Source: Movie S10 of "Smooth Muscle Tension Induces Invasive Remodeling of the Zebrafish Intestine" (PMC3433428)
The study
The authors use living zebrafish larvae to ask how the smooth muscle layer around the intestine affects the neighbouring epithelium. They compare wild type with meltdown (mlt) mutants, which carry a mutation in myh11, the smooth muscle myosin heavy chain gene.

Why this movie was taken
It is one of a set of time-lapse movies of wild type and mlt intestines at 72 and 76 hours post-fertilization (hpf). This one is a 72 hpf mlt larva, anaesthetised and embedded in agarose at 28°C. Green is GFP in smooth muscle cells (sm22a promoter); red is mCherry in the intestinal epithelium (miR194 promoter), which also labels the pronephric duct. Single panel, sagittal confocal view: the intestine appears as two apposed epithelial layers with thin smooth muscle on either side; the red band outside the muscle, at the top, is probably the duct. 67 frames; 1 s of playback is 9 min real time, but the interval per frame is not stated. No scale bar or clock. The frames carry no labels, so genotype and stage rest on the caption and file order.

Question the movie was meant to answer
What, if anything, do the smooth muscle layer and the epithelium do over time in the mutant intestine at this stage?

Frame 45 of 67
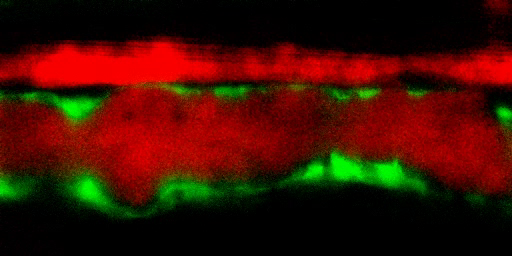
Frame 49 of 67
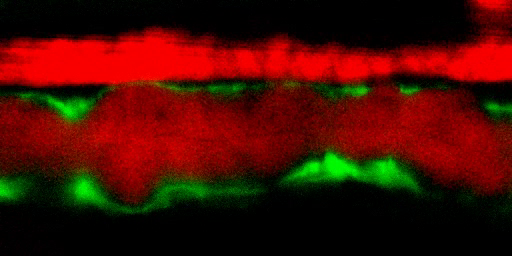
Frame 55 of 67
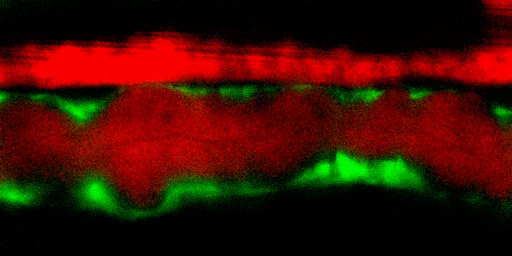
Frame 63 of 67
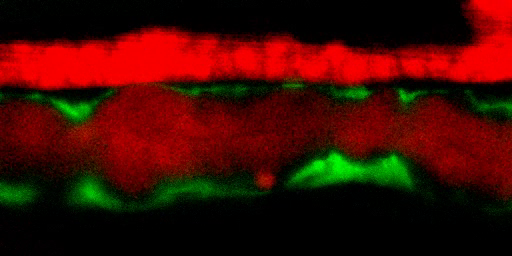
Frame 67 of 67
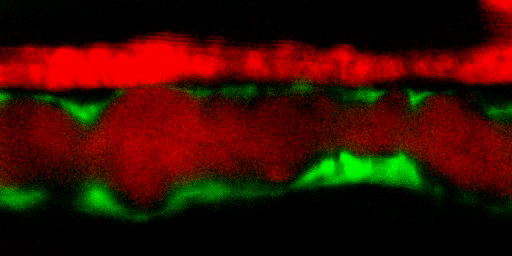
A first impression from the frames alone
A bright round mCherry body appears to move along the epithelium-muscle interface and stops before the new constriction. Seen: the body lies on the mound's inner face at 57, in the pocket at 59 and 61, and next to the ventral block at 63 and 65, and is faint at 67. Earlier notes place its first appearance in a gap in the ventral muscle at 56. The jump between 61 and 63 exceeds gut drift. Inference: if it is one body, it may have entered through a coat gap and moved along the basal side, with the constriction or narrowing space halting it. A leukocyte carrying epithelial debris is a guess. An extruded epithelial cell, a fragment, or successive different cells would also fit.

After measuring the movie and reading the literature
Bright red body travels beside mutant gut lining
In one mutant fish larva, a small, very bright red body is seen at a series of positions along the outer face of the gut lining, as if hopping; a wandering scavenger cell carrying gut material is the likeliest guess, but nothing in the movie identifies it or shows that the tightening muscle stopped it.

What this movie cannot test comes first: it has one optical plane, no marker for immune or dying cells, and one mutant larva. The cell type and the cause of the motion are therefore inference.

What is seen is solid. The gut lining carries a red label and its muscle coat a green one. A compact red body, saturating the detector in frames 58 to 62, appears in 12 of 12 frames from 56 to 67, well above the changes elsewhere. Its position shifts 208 pixels, over twice the gut's width, while the gut drifts about 9. In 7 of 12 frames it lies between lining and muscle; in the other 5 it overlaps the lining's edge.

The sequence looks stop-and-go. The body rests in the epithelial pocket for four frames, jumps 36 and then 75 pixels, and rests again for five until the file ends. A phagocyte carrying swallowed red material fits best, at about 40%. Zebrafish macrophages and neutrophils containing mCherry debris have been shown around transformed skin cells. Several results count against it. No cell is resolved around the red body, and a search for a dark cell outline was unspecific. Size and brightness drop at the largest jump, so several bodies crossing the plane remain possible. Under an interval read by eye from Figure 6 and an assumed gut width, the largest jump is fast even for a leukocyte. Green is slightly raised in 2 of 12 frames, so autofluorescence is unlikely rather than excluded.

Two parts of the first reading are not supported. Entry through the muscle gap at frame 56 is doubtful, because a blurred body of similar size already lies over the epithelium at frames 50 to 54. Halting by the new constriction is not shown: the body rested nearly as long in the pocket, where no block stood, and came to rest about 15 to 22 pixels short of the bright block.

The one comparable wild type movie shows no such body in 80 frames, though its image is hazier. One larva of each genotype allows no link to the mutation.

Figure 6, which shows this experiment, and the passages found in the source paper do not mention the body. A later mlt paper says invading cells stay attached. What could be new is only the place, between lining and muscle of this gut. A z-stack time-lapse with macrophage and neutrophil reporters and a death marker would decide. As it stands this is a single, probably ordinary, event.

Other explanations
1. Different bodies crossing one thin plane in turn, about 25%. For: identity across 57-58 and 62-63 unproven; size and brightness drop at the largest jump; other red bodies flash up at frames 1, 12-16 and 17. Against: never two comparable bodies at once in 12 frames; ordered rightward sequence.
2. Passive movement of an extruded or apoptotic fragment in fluid between the layers, about 20%. For: round, compact, dims at 64-67. Against: rests and restarts with only about 9 px of drift.
3. A live detached epithelial cell migrating, about 8%. For: carries the epithelial label and this epithelium invades. Against: round, bright and fast; a later mlt paper says invading cells do not detach.
4. Autofluorescent, pigment or blood-borne particle, or artefact, about 7%. For: saturated disc at frame 17 and a fast streak at frame 8 outside the gut; green raised at 57 and 62. Against: green not raised in 10 of 12 frames; tissue-confined sequence.

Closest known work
PMC3001901 (opened at passages) is nearest: in live zebrafish larvae neutrophils and macrophages engulf transformed skin cells, and mCherry debris is seen inside leukocytes. Same: label from a tissue carried by phagocytes. Differs: skin, oncogene, leukocyte markers. What would be left as new is only the place: the mlt gut epithelium-muscle interface, and only if the phagocyte reading is right.
PMC4892660 (opened at passages): later myh11/mlt paper; invasive cells do not detach from neighbours; passages returned describe no leukocytes in the gut.
PMC3433428 (source, opened): no mention found.
PMC6328554 (abstract only): macrophages recruited to damaged larval liver. PMC4553390 (abstract only): motile microglia clear dead spinal neurons. Same kind of event in other tissues.

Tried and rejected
- Gut drift as cause: about 9 px against 208 px.
- Noise or a stationary object: rejected by tracking.
- Yolk-like autofluorescence: unlikely, green not raised in 10 of 12 frames, but side samples include muscle.
- Dark unlabelled cell around the body: test came out unspecific; this counts against the phagocyte reading.
- Constriction as stopper: similar rest at 58-61 without a block, gap of about 15-22 px.
- Splice: the only large discontinuity in frames 1-62 is 27-28 (16.8 vs about 5); printout cut after 62, so the 62-63 step was not checked by this measure, though images 61-65 look continuous.
- S8 repeat: detections dominated by moving tissue and yolk, not counted.
- S9 control: best relative brightening 0.81, highest values mostly at the image margin, against 4.0 here.

